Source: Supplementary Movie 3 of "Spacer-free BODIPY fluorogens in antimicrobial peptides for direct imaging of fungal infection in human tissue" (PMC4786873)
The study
The authors build a tryptophan amino acid carrying a BODIPY dye and put it into short versions of PAF26, a synthetic antifungal hexapeptide. They test the labelled peptides as imaging probes for the fungal pathogen Aspergillus fumigatus.

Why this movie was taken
It follows live A. fumigatus cells, at high resolution, as they are exposed to peptide 8, a cyclic BODIPY-labelled PAF26 analogue. Cells were pre-treated with a cell membrane counterstain (red). Peptide 8 (green, 2 µM) was added after about 20 s and was not washed out. The dye is designed to be dim in water and brighter in hydrophobic surroundings, so green reports peptide in such surroundings rather than all peptide present. Single-panel confocal view with red and green overlaid; overlap looks yellow to orange. 29 frames, with a printed clock from 0 to 574 s, so about 20 s apart on average. Scale bar 2.5 µm.

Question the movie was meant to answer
Does green signal from peptide 8 appear in the fungal cells after it is added, and if so when, where, and does its distribution change over time?

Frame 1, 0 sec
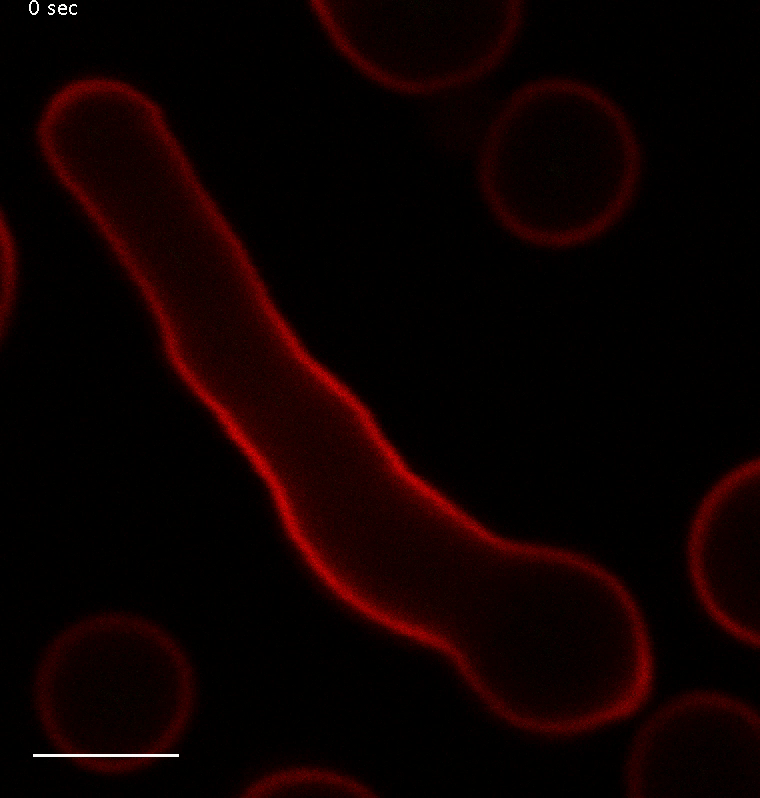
The central cell is an *Aspergillus fumigatus* germling: a swollen conidium about 3 µm across that has put out a germ tube about 2 µm wide, with rounded conidia lacking visible germ tubes around it. In growing germlings, secretory vesicles bring membrane and wall-building enzymes to the tube's tip, while turgor pushes the new wall outward and endocytosis recycles membrane. Outside the plasma membrane lies a wall of glucans, chitin and mannoproteins, which the peptide must cross.

PAF26 is short, cationic and tryptophan-rich. Earlier work suggests it binds the negatively charged fungal surface, enters partly by endocytosis, collects in vacuoles and later reaches the cytoplasm as the cell dies. Peptide 8 should light up wherever its BODIPY enters a hydrophobic setting, so the experiment asks whether it stops at the envelope or reaches internal membranes.

For now the cells are at baseline, before peptide addition, and show no clear peptide signal. The membrane counterstain traces a continuous outline around the germling and its neighbours, with only a faint haze inside, so little dye has reached internal membranes. It is weaker at the germ-tube tip and on some conidia, perhaps from differences in dye access or focal height. One frame cannot show whether the tube is still growing.

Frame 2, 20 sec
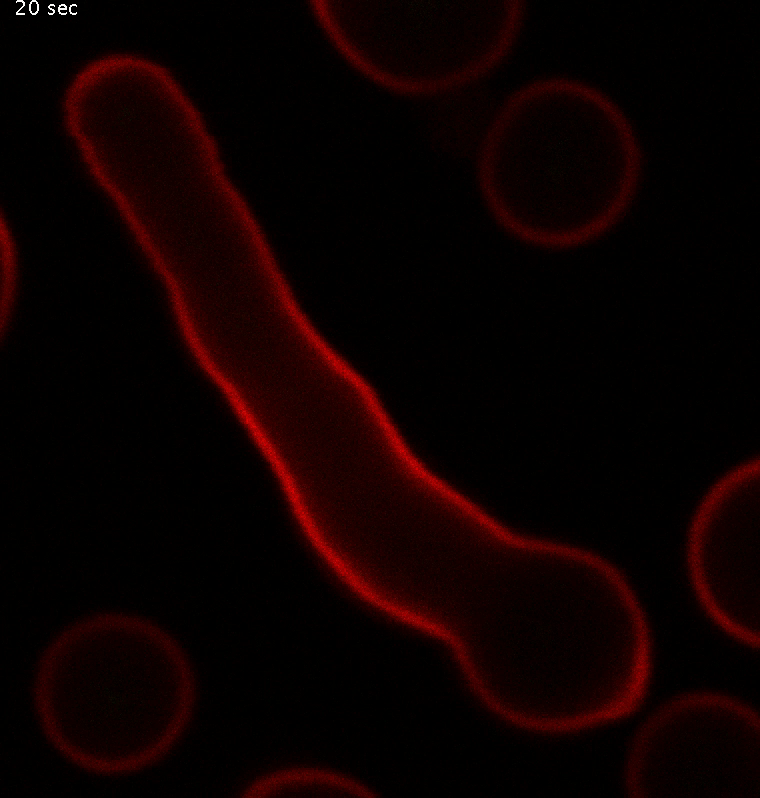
The germ tube has swung sideways by roughly half a micron at its tip, pivoting about its conidium, while the conidium and its neighbours held their places. The spore body is therefore probably anchored to the surface, with the tube largely free in the medium. The tube moved as one piece, with its bends and width nearly preserved, as expected of a wall kept stiff by turgor. Fluid flow, perhaps from the peptide being pipetted in around now, is the likeliest cause. Growth does not explain it: the whole shaft shifted, whereas germ tubes extend at the apex, and any elongation over 20 s would be too small to separate from the swing.

No cell shows a clear peptide 8 signal yet, at the envelope or inside. Either the peptide has not reached the cells, or too little has entered a hydrophobic setting to light up. The membrane counterstain still outlines continuous, smooth envelopes, so the baseline holds.

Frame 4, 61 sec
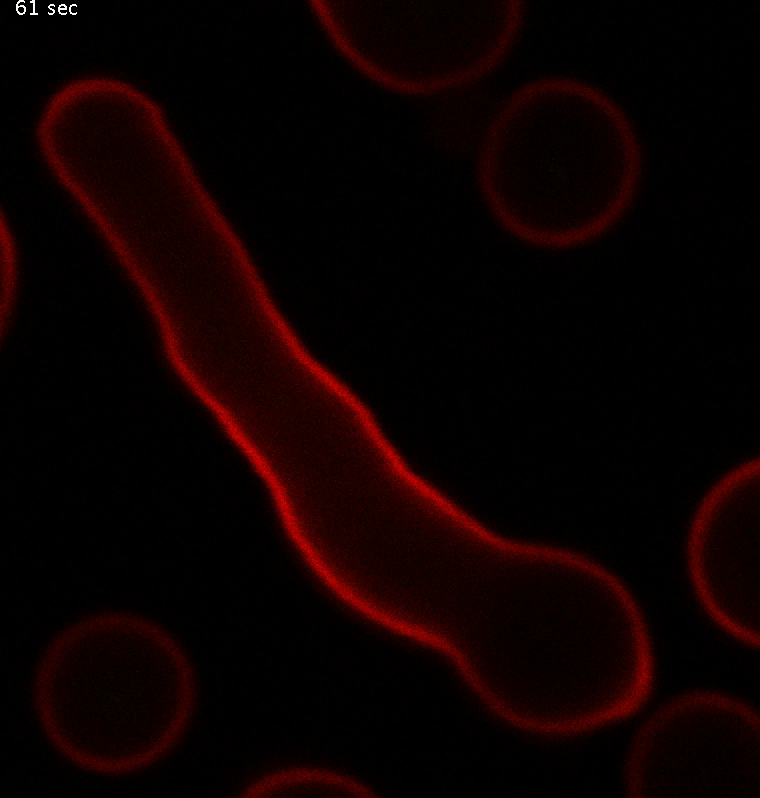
Peptide 8 reaches the germling by 41 s, about 20 s after the planned addition. A weak signal rises above baseline all along the germ tube's rim at nearly the same level, slightly higher at the apex, and one conidium beside the spore body also brightens faintly. The other conidia show almost nothing. Even labelling of the whole tube suits peptide arriving from the surrounding medium better than peptide entering at the tip and spreading back. The spore body stays near baseline, so its older wall, or poorer access beside its neighbours, may slow the peptide.

The 61 s frame repeats the 0 s image exactly, noise included, so it says nothing about the cell at that time. The apparent loss of signal cannot be read as peptide washing off.

Between 20 and 41 s the tube swung back, its tip ending within about 0.1 µm of where it began. The conidium and its neighbours stayed put, so the tube rocks about an anchored spore and is not pushed steadily one way. Its length and width are kept, and the membrane counterstain is a continuous outline, with no sign of gross membrane damage.

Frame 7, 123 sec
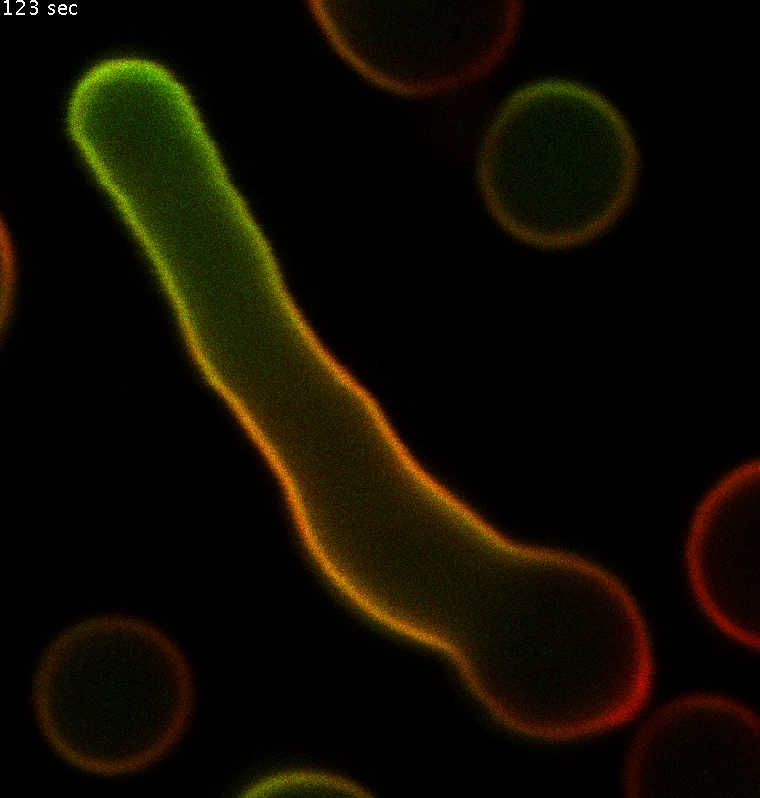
Peptide 8 is loading quickly into the germling's envelope. Since 41 s its signal has risen six- to eightfold along the tube's rim by 82 s, then more slowly to 123 s. The whole tube gains together, so the peptide is not advancing down from the tip, but the apex is brightest, roughly one and a half times the rest of the rim. The spore body lags, most of all on the side facing the neighbouring conidia.

In growing hyphae the apical wall is new, thin and poorly cross-linked, and the membrane turns over quickly, so cationic peptide probably reaches lipid there more easily. The apex is also the freest part of the cell, so better access could contribute. Neighbouring conidia light up unequally and sometimes on one side, which supports some role for access. Counterstain is weaker at the tip, which exaggerates the contrast, and it brightens on every cell at 82 s, so that rise is not a response of this germling.

A diffuse peptide haze fills the tube without clear vesicles or vacuoles. Relative to the rim it is about as strong as the counterstain's own haze was at the start, so most of it is probably out-of-focus envelope. The tube swung again but kept its width.

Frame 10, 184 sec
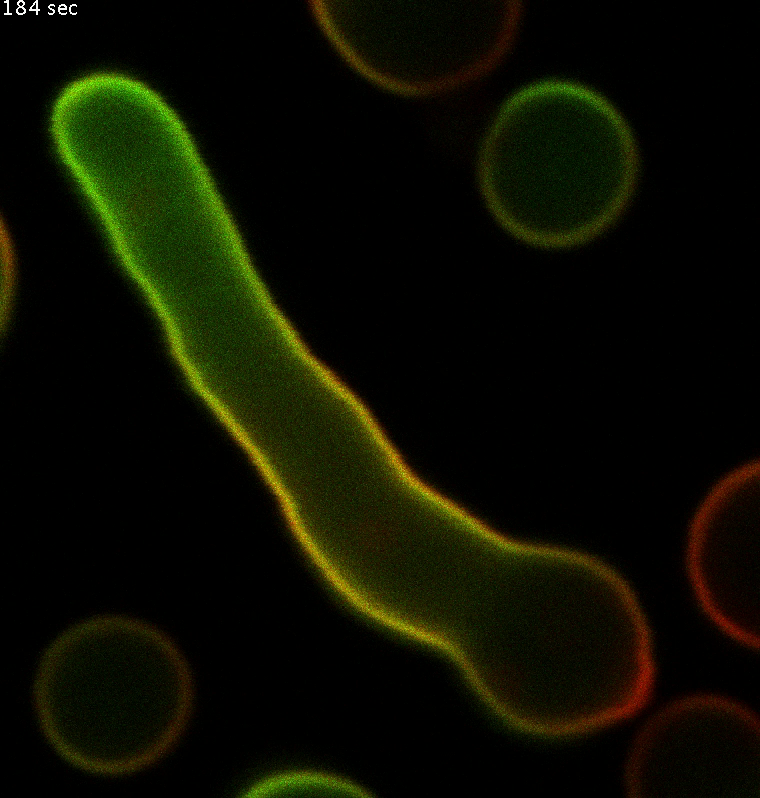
Peptide 8 is still building up along the germling's envelope, with the apex ahead. The mid-tube rim now carries more peptide signal than counterstain, and peptide edges much of the spore body; only the side facing the neighbouring conidia stays mostly counterstain. The apex has almost stopped gaining since about 164 s while the rest of the tube is catching up, as expected if the apical membrane filled first from the bath and the tube is following. A gradual rise like this does not suggest sudden rupture.

Neighbouring conidia gain signal unequally, so local access or wall differences probably matter as well as tip growth. Counterstain drops by about a sixth on all cells between 123 and 143 s, back to roughly its starting level. This is a field-wide change in the image, so it is no evidence that peptide is displacing the counterstain.

The haze inside the distal tube has strengthened, but mostly in step with the rim, so it is only weak evidence of entry. Faint counterstain-rich patches in the tube may be internal membranes, though they are barely above noise. The tip wobbled back and forth and briefly blurred, while the tube kept its shape, so there is no sign of collapse.

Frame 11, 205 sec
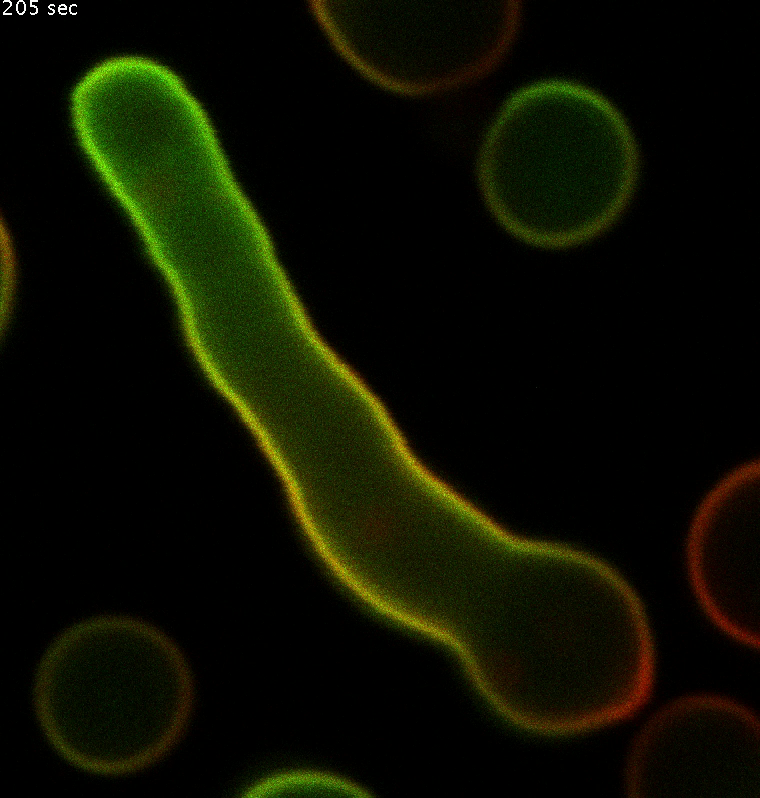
Peptide 8 continues to enter the germling's envelope without abrupt change. Its signal now dominates more of the distal tube's rim and rises slightly toward the base, while the spore-body side facing the neighbouring conidia stays mostly counterstain. This slow advance fits continued partitioning from the bath. The neighbouring conidia keep their unequal labelling with little change.

The haze inside extends a little further down the tube but remains diffuse, with no peptide-bright vesicles or vacuoles, so endocytic delivery is not evident. The faint counterstain-rich patches noted earlier now look more credible: those in the distal and middle tube keep their places within the cell as it moves, and another lies in the spore body. They are probably internal membranes that took up counterstain, though their identity is unknown.

The tip swung about another half micron, again pivoting near the spore body. Tube length and width are essentially unchanged, so neither growth nor loss of turgor is apparent.

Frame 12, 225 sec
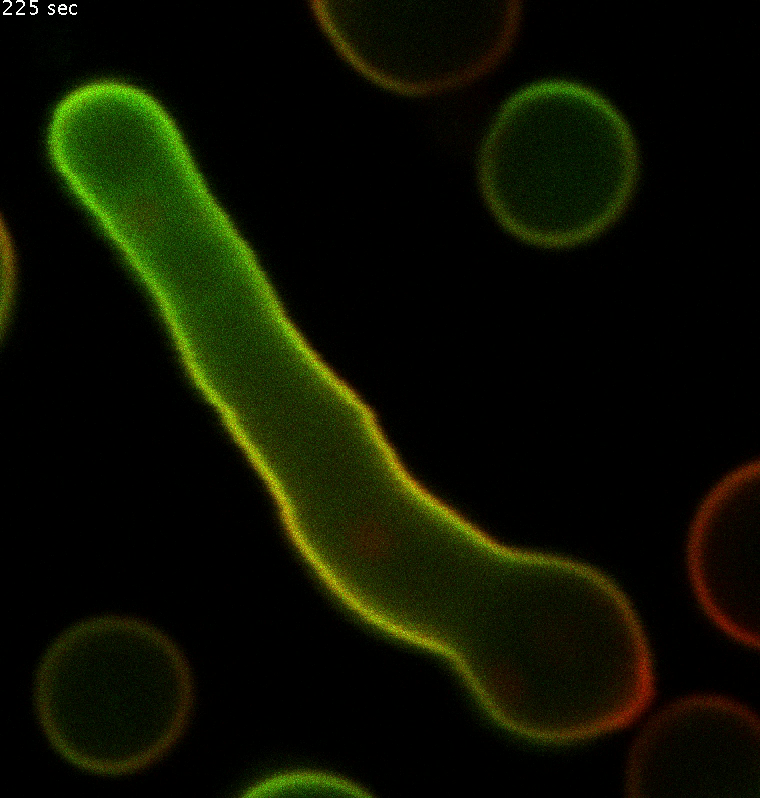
The germling's envelope is filling toward an even load of peptide 8. The signal rises by just under a tenth along the basal half of the tube in these 20 s, so the rim now differs little from base to distal tube and only the apex stands out clearly. The look of a stronger distal rim comes largely from weaker counterstain there. The spore-body side facing the neighbouring conidia remains mostly counterstain, and the neighbouring conidia keep their unequal labelling.

The counterstain-rich patch in the basal half of the tube is now clearer, and the distal patch has again travelled with the tube, so both are probably real internal compartments. None shows a matching focus of peptide signal, so peptide has either not reached their membranes or not accumulated there enough to light up. The haze around them remains diffuse but brightens somewhat, more than the nearby rim does in the middle and distal tube, which is a first hint of slow entry.

The tube swung about another half micron at its tip, with width and length essentially kept. Small steps in its outline midway probably reflect movement during the scan rather than wall buckling.

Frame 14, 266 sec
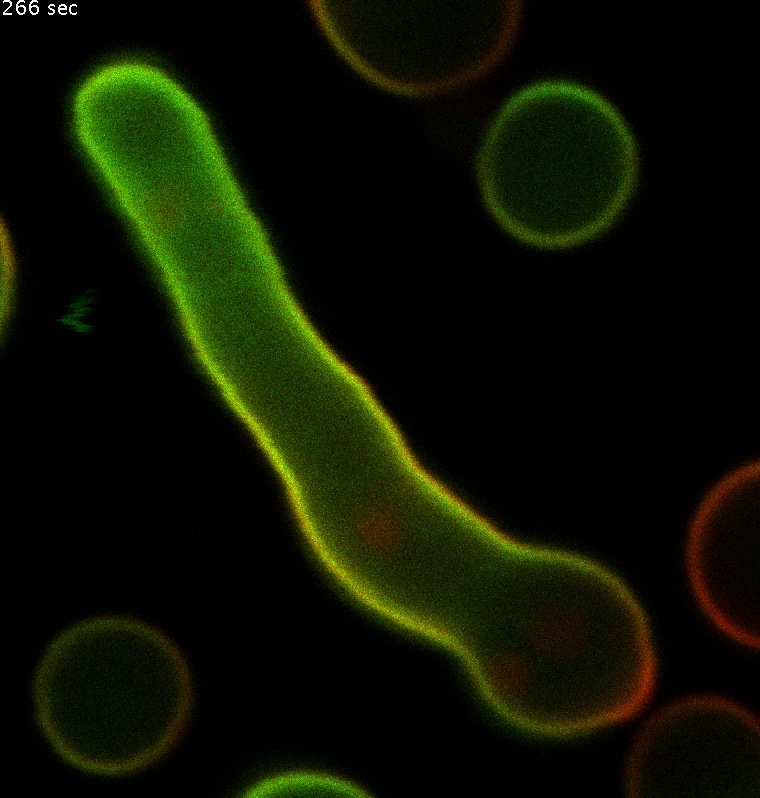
The germling's internal compartments are taking up more of the counterstain, while peptide 8 stays mainly at the envelope. The patch in the basal tube strengthens steadily into a rounded body somewhat under 1 µm across, and two patches are now distinct in the spore body, where I had earlier counted one. All keep their places in the cell, as does the fainter distal patch. They could be vacuoles fed by endocytosis, or nuclei with dye in or around them. Slow dye entry through a membrane disturbed by peptide is another possibility, and their shape and position alone cannot decide.

None of these bodies has a matching peptide focus, so the two dyes are still sorting differently. Peptide signal gains slightly on the counterstain along the basal tube's rim, consistent with slow partitioning, while its internal haze remains diffuse and strongest distally. The tip swung roughly another half micron and its edge softened, probably from a focus shift. The tube kept its width, so turgor seems intact.

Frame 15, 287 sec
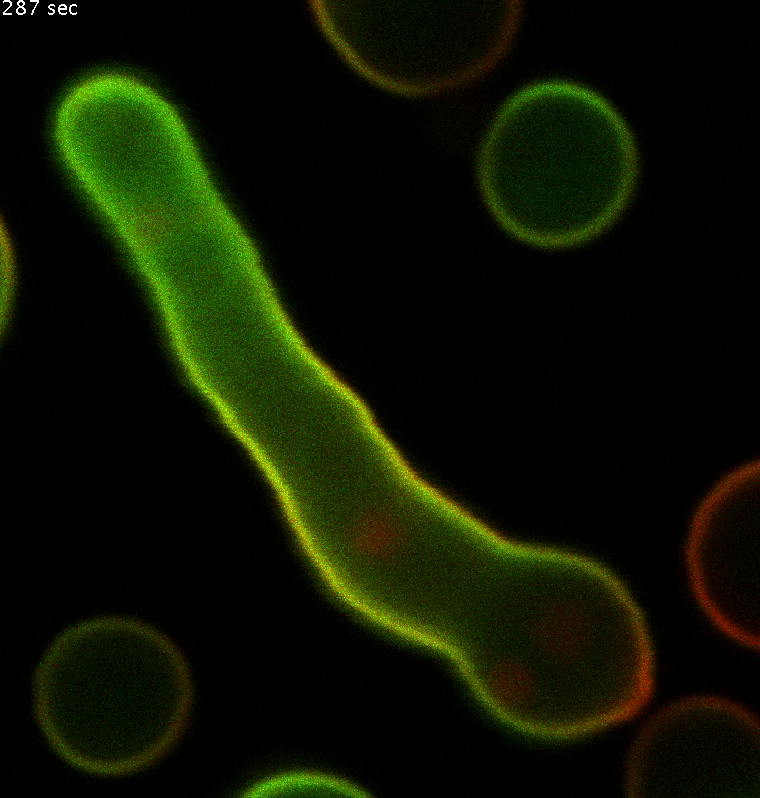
Peptide 8 is still accumulating in the germling slowly and without a visible jump. The tube's rim is now almost evenly labelled from base to distal part, with the apex only a little ahead, so the lengthwise gradient in the tube's envelope has largely levelled. The spore body has not caught up: its side facing the neighbouring conidia still carries mostly counterstain, although peptide there is rising too. If peptide spreads laterally in the membrane, it is too slow to erase that remaining difference; limited access where the cells lie close together could maintain it.

The basal-tube compartment is slightly clearer, as is one of the two in the spore body, consistent with continued slow counterstain accumulation, though the gain is near noise. None has a matching peptide focus.

The internal haze remains diffuse and strongest distally. The conidium with the brightest peptide rim also has a visible haze, and the tip is soft in focus here, so some of this light may come from out-of-focus envelope rather than peptide inside. The tube swung again, its tip by nearly half a micron, without losing width, so turgor appears to hold.

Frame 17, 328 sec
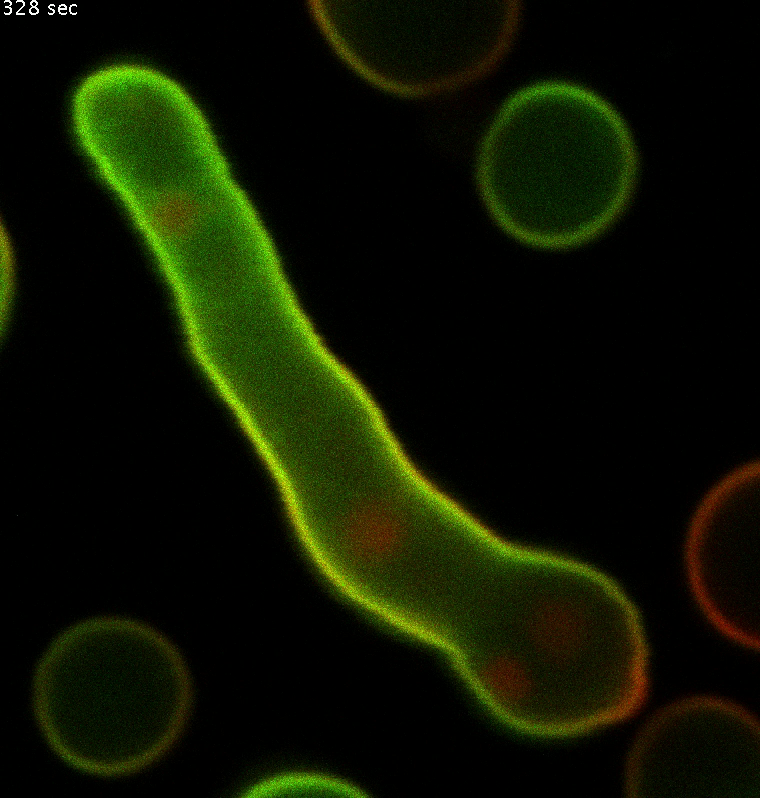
The germling's counterstain-rich compartments keep filling while peptide 8 stays mainly at the envelope. The basal-tube body has strengthened and is about 0.7 µm across, and both spore-body compartments are clearer. These regions barely moved, so continued slow dye entry is more likely than a focus change alone. The distal compartment also sharpened into a discrete round body by 307 s, but the tip came back into focus then, which accounts for at least part of that gain. It kept its distance from the apex as the tube swung, so it is probably held in place inside the cell. Vacuoles and nuclei both remain possible.

None of these bodies has gathered a peptide focus. With the distal rim sharper, the haze beneath it looks dimmer than at 287 s, so part of that haze was out-of-focus envelope. Even in focus, however, the inside of the distal tube is now nearly half as bright as its rim, against about a third at 82 s, while an ungerminated neighbour shows no such relative gain. Some peptide has therefore probably begun to enter the germling. The envelope stays smooth and the tube keeps its width, so gross collapse is still absent.

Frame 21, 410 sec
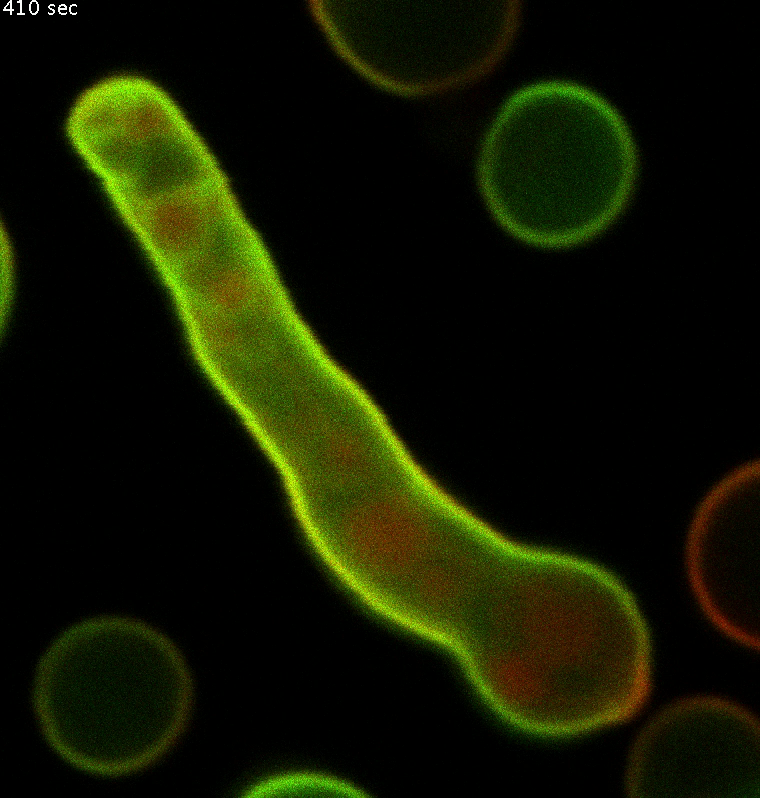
The germling is probably starting to lose its membrane barrier. From 328 to 389 s its compartments filled gradually, but by 410 s counterstain rose within about 20 s through the cytoplasm along the tube and, less sharply, in the spore body. The basal-tube body itself did not gain; its surroundings caught up with it, so its edge softened. Smaller stained bodies have also appeared along the tube. The neighbouring conidia barely changed, so this is not an overall brightness shift. Leakage through a peptide-disturbed membrane fits this abruptness better than endocytosis.

Peptide 8 entered the cytoplasm in the same step, though by less, rising most clearly around the basal-tube body. Distally it marks cytoplasm around a dye-poor zone behind the apex, perhaps a vacuole, which emerged from about 348 s. The distal round compartment stands out as a peptide-poor disc by 389 s, so internal peptide is collecting around these compartments and not in them. Out-of-focus envelope would not readily outline such structures.

The cell is also shrinking slightly: since 328 s the tube has lost about 0.2 µm of length and several per cent of its width. Loss of both points to falling turgor more than to tilt, although there is no gross collapse.

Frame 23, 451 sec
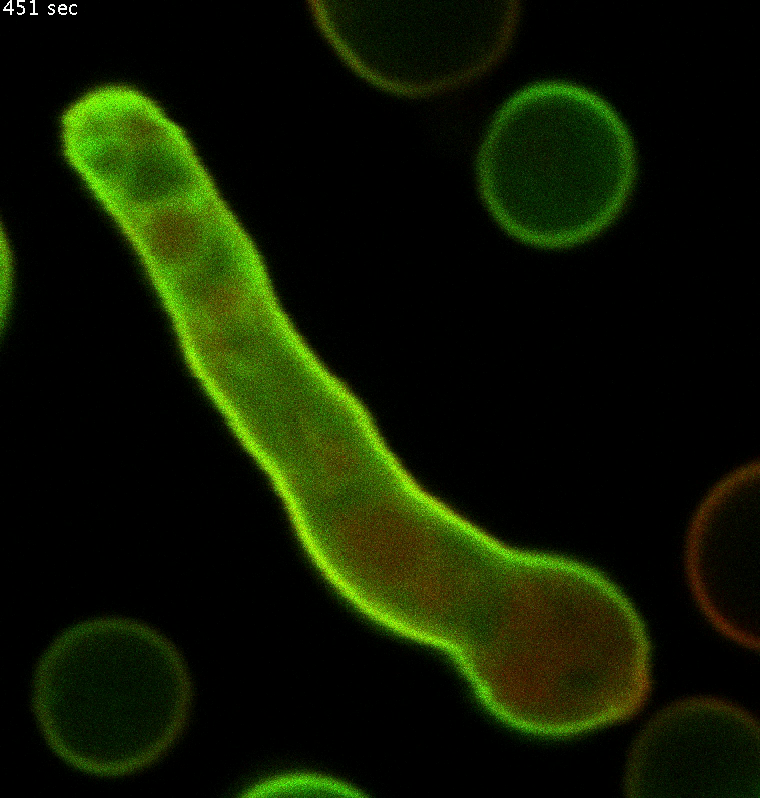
The germling's interior has passed its abrupt change and settles into a slower phase. By 430 s counterstain rises further in the spore body and lower tube, while the rest of the tube holds its new level. The two spore-body compartments and the basal-tube body lose definition mainly because the cytoplasm around them is now stained about as strongly as they are, so their fading need not mean that they burst or emptied.

Peptide 8 changes little in the cytoplasm between 410 and 451 s, gaining only slightly. It looks stronger at 451 s chiefly because the counterstain drops by about a quarter on every cell at once, germling and conidia alike; a shift that uniform is an imaging change and not dye leaving the cell. Peptide still outlines the dye-poor zones behind the apex, as expected if it is binding cytoplasmic membranes or proteins while vacuole-like spaces exclude it. The neighbouring conidia show no comparable internal pattern.

The distal round compartment stays discrete and relatively poor in peptide, so internal organization is not lost uniformly. The tube has not visibly shortened or narrowed further, which suggests that the slight loss of turgor has paused.

